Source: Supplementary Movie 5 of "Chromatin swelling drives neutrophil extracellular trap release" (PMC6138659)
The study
The authors isolate neutrophils from the blood of healthy human donors, stimulate them in culture, and use live fluorescence imaging and atomic force microscopy to study the physical side of NETosis, the process by which neutrophils can release their DNA as neutrophil extracellular traps (NETs).

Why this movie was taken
It is one of three single-cell examples cut from a larger wide-field time-lapse (Supplementary Movie 3), part of the basic description of how stimulated cells behave. The cells were treated with PMA (phorbol-myristate acetate, 100 nM for live imaging), a chemical stimulus used to induce NETosis. Chromatin is stained with Hoechst 33342 and shown in greyscale; the cell membrane is not labelled. Single panel, conventional wide-field fluorescence, so the image is a 2D projection. One frame per minute; the printed clock (h:min:s) runs from 00:02:00 to 03:30:00. In the paper, stimulation is time 0. Scale bar 10 µm.

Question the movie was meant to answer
Do the shape, area and brightness of the chromatin in a single stimulated neutrophil change over time, and if so, when and how?

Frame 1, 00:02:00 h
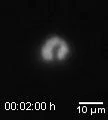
This is a human neutrophil, a short-lived blood cell that kills microbes by engulfing them, by releasing granule proteins and, in some conditions, by expelling its own DNA as a NET. Its nucleus is normally folded into lobes joined by narrow bridges, with most of the chromatin tightly packed and transcriptionally quiet. Around it lie granules loaded with elastase and myeloperoxidase, a cytoskeleton and the plasma membrane, all unlabelled here.

PMA bypasses surface receptors and activates protein kinase C directly. In other work this switches on NADPH oxidase; the oxidants help free granule proteases to enter the nucleus, where they cut histones and loosen chromatin, while histone citrullination may contribute. The experiment asks whether and when this cell's chromatin gives up its packed, lobed form. Hoechst reports where the DNA is and how concentrated it is.

Two minutes after stimulation, the nucleus still has its resting architecture. The chromatin forms a horseshoe about 11 µm across, its two thick arms joined by a continuous bend around a DNA-poor cleft, which is probably cytoplasm. No DNA is seen spreading beyond this outline, so decondensation is not visible. PMA signalling has probably begun, but this stain cannot show it.

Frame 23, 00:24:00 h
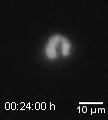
The neutrophil is still in the lag before any visible chromatin loosening: 22 minutes on, its nucleus keeps the same horseshoe, with both arms, the connecting bend and the DNA-poor cleft intact. The chromatin outline remains about 11 µm across. Loosening chromatin would be expected to fill the cleft and blur the arms, and neither happens. The nucleus tilts slightly, ending with one arm reaching a little farther than the other. Its shift of 1 to 2 µm is shared by neighbouring cells in the parent wide-field movie, so it is stage drift and does not show that the cytoskeleton is moving the nucleus. The slight gain in Hoechst signal comes with a brighter background, so it is not good evidence of compaction.

This quiet nucleus does not mean a quiet cell. In other work, PMA triggers the oxidant burst within minutes, and active granule protease is already in the cytosol by 30 minutes, before it reaches the nucleus (PMC4471680). Here, the lamina and the histone-bound packing are probably still largely intact.

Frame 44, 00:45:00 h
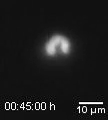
The neutrophil draws its nucleus into a slightly more compact form, the opposite of the expected loosening. The horseshoe keeps its size until about 40 minutes, then over the next five minutes its arms shorten by about 1 µm, from roughly 10 to 9 µm along the arms, while its width barely changes. The projected area falls by only about a tenth. The cleft becomes shorter and more wedge-shaped but stays open, so the lobed fold survives and no DNA spreads outward.

Hoechst signal climbs gradually over the interval and is highest once the arms have shortened. Summed over the nucleus it gains about 10%, the same as in neighbouring intact cells of the parent wide-field movie, so that part is continuing dye uptake; packing the same DNA into a smaller area explains the sharper peak at the end. Cytoskeletal contraction or cell rounding may be squeezing or reorienting the nucleus; in a 2D projection, arms tilting toward the viewing axis would also look shorter and brighter. True condensation is therefore unproven. Any protease attack on histones has not yet produced visible swelling.

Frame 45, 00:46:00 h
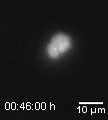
The neutrophil's nucleus loses its open horseshoe within a single minute. The two arms now lie against each other, and the DNA-poor cleft has closed to a shallow notch and a faint seam between the lobes. The chromatin forms a lobed oval, roughly 11-12 µm by 8 µm, tilted relative to the old horseshoe. The shortening in the previous minutes now looks like the start of this rearrangement.

The brightest parts of the arms dim and Hoechst signal becomes more even, which argues against simple compaction. Chromatin spreading into the cleft would fit an early loss of packing, perhaps as proteases or histone modification weaken the histone-DNA contacts and the lamina. However, such a fast change also suits the cytoskeleton or cell rounding folding and turning the whole nucleus, so that its arms overlap in projection. The outline stays bounded, with no DNA escaping. If this is decondensation, the lobes should keep merging and the area growing; a rotated nucleus could reopen its cleft.

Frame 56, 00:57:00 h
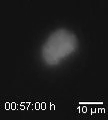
The neutrophil's chromatin is now decondensing: it swells steadily from about 12 by 8 µm to about 16 by 12 µm, roughly doubling its projected area in 11 minutes. The lobes merge as the seam between them fades, leaving only a shallow notch at the former cleft. The cleft never reopens, so rotation or overlapping arms no longer explains the change well, although they may have contributed to the sudden step at 46 minutes.

Hoechst signal falls by about half above background as the area doubles, as expected if the same DNA is diluted into a larger space rather than lost; bleaching or focus drift alone would not enlarge the nucleus this way. Proteases and histone modification have probably weakened the packing, letting the charged, crowded polymer expand by its own swelling pressure.

The edge remains compact, so something still confines the DNA. Without a membrane label, this could be a stretched nuclear envelope or, if that has ruptured, the cytoplasm and plasma membrane. No NET has been released.

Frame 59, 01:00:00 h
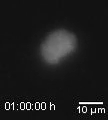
The neutrophil's chromatin reaches the end of its first swelling and begins to draw in. Until 59 minutes it still expands, gaining nearly another tenth in projected area while Hoechst signal dims slightly, so loosening has slowed but not stopped. In the last minute the direction reverses: the area falls by about a tenth, the mass becomes a little shorter, and the signal brightens by about a tenth. Because summed signal stays level throughout, the DNA is first diluted and then gathered again, not lost.

The outline is still about 15-16 µm across at its longest and nearly uniform inside, with no clear lobes and only a shallow dent where the cleft was. At 60 minutes one end pulls back slightly while the opposite edge advances, as if soft chromatin were being pushed along by whatever confines it. Contraction of the cell around its chromatin could do this, and so could a slight tilt in projection; one minute of reversal cannot separate them. The faint haze around the edge was already present and is probably out-of-focus light, so there is still no sign of DNA release.

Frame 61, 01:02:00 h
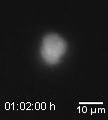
The neutrophil's swollen chromatin is pulled into a smaller footprint, probably because whatever confines it is contracting. Over two minutes it shrinks from about 16 by 12 µm to 13-14 by 10-11 µm, losing roughly a quarter to a third of its projected area. The retraction is one-sided: one end draws in by about 4 µm while the opposite edge creeps outward by up to 1 µm. Neighbouring cells in the parent wide-field movie do not move, so this is not drift.

Hoechst signal above background rises by nearly half while summed signal stays almost constant, as expected if the same DNA is stacked over a smaller area. Its lobes do not return, which argues against restored packing. The cell may be losing adhesion and rounding up, making its soft chromatin taller and narrower with little volume change; true compression or tilting is also possible in a 2D projection. In other work, elastase released during NETosis degrades F-actin and the neutrophil rounds up (PMC4471680). Without a membrane label, the confining layer remains unknown here.

The slight reversal at 60 minutes was the start of this retraction. The DNA remains contained.

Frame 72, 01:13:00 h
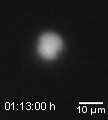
The neutrophil finishes drawing in its swollen chromatin, then holds it as a rounded, contained mass. The retraction slows sharply: the long axis shortens by only about another 1 µm, to roughly 12 µm, mostly by 66 minutes, while the width stays near 11 µm. The outline then changes little for seven minutes, a true plateau. The mass meanwhile slides nearly 2 µm farther from the end that retracted, which neighbouring cells do not share, as if the cell were settling onto its remaining attachment.

Hoechst signal keeps rising modestly after the area has levelled off, so a smaller footprint cannot explain all of it. Summed signal gains about 6%, as in intact neighbours in the parent wide-field movie, so continuing dye uptake is the likeliest cause. Distinct lobes do not return, so repacking remains unlikely. A shallow dent persists on one flank, perhaps where granule-rich cytoplasm presses in or the old fold remains.

In other work, PMA-treated neutrophils lose filamentous actin within an hour (PMC7502743), which would weaken the cortex as the cell rounds up. Here, swelling pressure and confinement are probably near balance, and no DNA has escaped.

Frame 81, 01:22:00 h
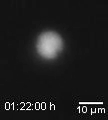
The neutrophil holds its swollen chromatin in the same contained state for another nine minutes, so the plateau that began near 66 minutes has now lasted about a quarter of an hour. The mass stays about 11-12 µm across, becoming at most marginally rounder, and Hoechst signal is close to level. The earlier rise in signal has therefore largely stopped, as expected if rounding and any added dye binding are nearly complete.

The shallow dent stays on the same flank, so the chromatin is not visibly rotating. Freely flowing material would probably smooth it out, which suggests that a neighbouring structure, perhaps granule-rich cytoplasm, or a remnant of the old fold maintains it.

A steady outline does not mean the cell is inactive: proteases may still be cutting histones, and the cortex or membrane may be weakening, neither of which Hoechst can show. Confinement still holds, with no DNA released.

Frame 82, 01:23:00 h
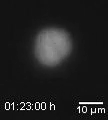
The neutrophil's confinement probably gives way here: after a plateau of about 17 minutes, its chromatin suddenly expands from about 11-12 µm to nearly 16 µm across. The projected area grows by 60-100% in one minute, depending on where the soft edge is drawn, whereas the first swelling took 11 minutes to double it. Slow loosening by proteases would not readily explain such a jump; release of a swollen, compressed polymer after cortex or plasma-membrane rupture would.

Expansion is uneven, with the edges on the dented side advancing about 3 µm and the opposite edges 1 µm or less, so the barrier may have yielded on one side or adhesion may hold the other. The dent becomes a shallow flattening.

Hoechst signal above background falls by only about a quarter, so the summed signal rises by nearly 40% in this minute. Cell flattening would leave that sum unchanged, and neighbouring cells in the parent wide-field movie do not brighten, so a focus change is not the cause. More dye is probably reaching the DNA through a leaking membrane. The DNA is still one coherent mass without strands, so this may be the onset of NET release, but extracellular DNA is unproven without a membrane label.

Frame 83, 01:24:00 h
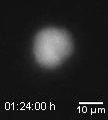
The neutrophil's chromatin keeps spreading, but far more slowly than in the preceding minute: it grows from about 16 to 17-18 µm across, adding roughly 20% to its area. A fast jump followed by slower spreading fits a swollen polymer that has lost its confinement and is now relaxing against its own entanglement and drag.

Hoechst signal above background rises by about a third while the area also grows, so the summed signal goes up by another 40-45% and has now about doubled in two minutes. Neither dilution nor simple cell flattening would do that. The dye probably reaches more DNA, as expected if the plasma membrane has become leaky and loosened chromatin exposes more binding sites. Neighbouring cells stay level at this moment, which rules out focus or lamp changes, and in the parent wide-field movie many of them show the same doubling at their own bursts. This strengthens the case for rupture.

Signal now falls gradually from a bright centre to a softer edge, suggesting a dome of DNA without a firm boundary. The flattened flank persists, so something may still hold it there. No strands appear, and extracellular release remains unproven.

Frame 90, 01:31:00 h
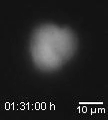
The neutrophil's chromatin goes on spreading slowly, from about 17-18 to 20-21 µm across in seven minutes, or some 25% more area. The sudden burst has given way to sustained creep, as expected for an entangled polymer swelling against its own drag.

Hoechst signal dims by roughly 15-20% above background and the edge softens, so the DNA is mostly thinning out. Summed signal gains only about another tenth, within the first two minutes, and is then flat, so any gain in dye access is over.

Spreading is uneven: from about 88 minutes a notch appears roughly a third of the way round the margin from the flattened flank, because the DNA there barely advances while both sides bulge past it. The notch and the flank bracket a lobe of thinner DNA beside a denser one. Membrane remnants, adhesion or a denser chromatin tether may be pinning these spots; two lobes loosening unequally could also do it.

In membrane-labelled cells of the same study, neutrophils have rounded to about 15 µm or less by the time they rupture, so a 20 µm mass favours DNA outside the cell. Without a membrane label here this remains unproven.

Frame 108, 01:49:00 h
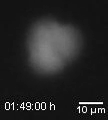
The neutrophil's chromatin is still expanding, but at well under half its previous rate: it grows from about 20-21 to 23-24 µm across in 18 minutes, adding roughly a fifth to a quarter to its area. Slowing creep is what a swelling polymer network would do as its internal pressure falls and its entanglements resist further stretching.

Hoechst signal above background drops gradually by about 25% while summed signal stays within a few per cent, so the DNA is being diluted rather than lost, and bleaching adds little. The softer edge fits thinner DNA, some of it probably above the focal plane.

The notch and the flattened flank both persist, the flank now slightly indented. They border a dimmer lobe beside a denser one, so uneven loosening of two chromatin regions, or local tethering, remains plausible.

The DNA now covers about as much ground as a fully spread neutrophil, and far more than the rounded cells seen just before rupture in membrane-labelled movies of the same study. That strengthens the case for extracellular DNA, still as a coherent cloud without visible strands. Only a membrane label could confirm it.

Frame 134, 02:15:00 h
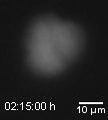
The neutrophil's chromatin is approaching the end of its expansion: over 26 minutes it creeps from about 23-24 to 25-26 µm across, adding some 10-20% to its area, well under half the previous rate. No new burst interrupts the creep. The loosened DNA network is probably near a swelling balance, with little pressure left to stretch its entanglements or any remaining attachments.

Hoechst signal above background falls gradually by about 15-20% while summed signal drops only a few per cent, so spreading accounts for nearly all of the dimming and bulk DNA loss is unlikely. The margin becomes more diffuse, as expected for thin DNA at the edge of a cloud.

The notch becomes shallower as thin DNA creeps past it, but the flank indentation keeps its depth of about 1 µm, and a faint dim band still separates the two lobes. Free mixing would have erased this pattern, so the chromatin behaves more like a connected gel, perhaps locally tethered, than a dispersing liquid. Extracellular release remains likely but unproven.

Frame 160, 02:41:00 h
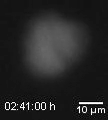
The neutrophil's chromatin has almost stopped expanding: over another 26 minutes it gains only about 1 µm, from roughly 26 to 27 µm across, without any new burst. The expansion is lopsided, with the dimmer lobe's faint outer margin creeping outward by 0.6-0.8 µm while the denser lobe's edge hardly moves. The thinner part of the network may be less entangled or less firmly attached, so it yields longer.

Hoechst signal above background falls gradually by about 12%, while the area gains only about 5% and the summed signal drops by about 5%. Bleaching, DNA thinning beyond the detectable edge or slow nuclease digestion could explain the difference, and the movie cannot separate them.

The flank indentation stays about 1 µm deep and the dim band between the lobes remains clear. The two regions have now kept their identity for over an hour after the burst, which supports a connected, perhaps tethered gel near swelling balance. No strands appear, and extracellular release remains likely but unproven.

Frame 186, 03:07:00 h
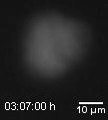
The neutrophil's chromatin has essentially reached its swelling limit: over 26 minutes its main outline stays near 27-28 µm across, with at most a slight outward creep of the faint margin. The loosened network probably has little swelling pressure left to drive it against its entanglements and any attachments.

Hoechst signal above background still falls gradually, by roughly 10%, although the area barely grows. About half of that is a drop in summed signal, so dilution in the plane no longer accounts for all of the dimming; bleaching, DNA spreading above the focal plane or slow nuclease digestion could each contribute. Other burst neutrophils in the parent wide-field movie lose signal at a similar pace, while intact ones keep brightening, so the decline goes with released chromatin and is not peculiar to this cell.

The outer edge of the flank softens a little, but the indentation in the denser DNA stays more than 1 µm deep and the dim band between the lobes keeps its contrast. The gel has therefore not visibly relaxed inside. The cloud stays coherent, without strands, and extracellular release remains likely but unproven.

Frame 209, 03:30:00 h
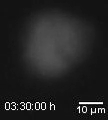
The neutrophil's chromatin stays at its swelling limit for the last 23 minutes: its main outline remains near 27-28 µm across, with no new burst, retraction or strands. A shift of under 1 µm is shared by neighbouring cells and is drift. Hoechst signal above background falls by about another 10% at almost constant area, so bleaching, DNA spreading out of focus or slow nuclease digestion remain possible causes. The flank indentation and part of the dim band next to it persist, so the two regions have not mixed, as expected for a connected gel.

Over the whole movie, this cell's chromatin went through a lag, about 13 minutes of swelling while confined, a retraction and plateau, then an abrupt expansion at 83 minutes that slowed to a stop. The early phase probably needed enzymes to loosen the packing; the later relaxation could be driven passively by polymer swelling, although no inhibitor tests this here. NET release is likely, but membrane rupture remains inferred.

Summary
PMA activates protein kinase C directly. In other work, this leads to oxidants and granule proteases that loosen histone-DNA packing, so chromatin becomes a swelling polymer held in only by its surroundings. Here Hoechst shows only the DNA. The neutrophil kept its horseshoe nucleus until about 40 minutes. Its arms then shortened slightly, and the cleft closed within one minute at 46 minutes. By 57 minutes the lobes had merged into a dimmer mass of about 16 by 12 µm that was still bounded, and swelling peaked at 59 minutes. Between 60 and 66 minutes this mass drew in to about 12 µm and brightened, probably as the cell rounded up, and it held there until 82 minutes. At 83 minutes it jumped to nearly 16 µm, and its summed Hoechst signal doubled within two minutes, probably because the confining membrane failed. It then crept outward ever more slowly, to about 23-24 µm at 109 minutes and 27-28 µm by 187 minutes, thinning into a coherent cloud. NET release is likely, but rupture was inferred, not seen.

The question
Yes, and the movie answers clearly for this cell: shape, area and brightness all change, in distinct phases. The horseshoe at 2 minutes persists through a lag, becomes a merged, larger and dimmer mass by 57 minutes, then a compact, round, bright one at 82 minutes. The steps at 45-46 and 82-83 minutes are abrupt, and neighbouring cells in the parent wide-field movie do not change at those moments, so they belong to this cell. The frames at 109 and 210 minutes show a far larger, softer, dimmer cloud whose expansion slows to a stop. Brightness is the least secure measure, because dye uptake and bleaching also affect it: intact neighbours keep brightening throughout, while burst cells slowly fade. The movie only partly explains how: enzymes, confinement and rupture are unlabelled, and one cell cannot establish typical timing; its neighbours burst anywhere from about 40 minutes to beyond two hours.

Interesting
First, already swollen chromatin retracted at 60-66 minutes without regaining lobes. The cell may round up and make it taller, or the cortex may compress it. More than half of the neighbours that burst also shrank before bursting, and membrane-labelled cells of the same study contract around their swollen chromatin. The retraction is clear, its cause uncertain; confocal stacks with membrane and actin labels, plus myosin or actin inhibitors added near 58 minutes, would separate these.

Second, summed Hoechst signal rose by nearly 40% during the jump at 83 minutes and by as much again at 84 minutes. A leaky membrane probably admits more dye to newly exposed DNA. I am fairly confident: neighbours stayed level, which excludes focus, and about twenty of them show a similar doubling at their own bursts. A membrane-impermeant DNA dye with a membrane label and z-stacks would test it.

Third, an indented flank and a dim band persisted to 210 minutes, and a flank dent is already visible at 57 and 82 minutes. The cloud may be a connected gel that remembers the nuclear fold, or may be tethered locally. In a membrane-labelled cell of the same study, membrane-rich material stays in the former cleft even after rupture, so trapped cytoplasm is another candidate. Continuity with the original cleft is a guess. Photobleaching patches, lamin staining and brief DNase treatment could distinguish these.

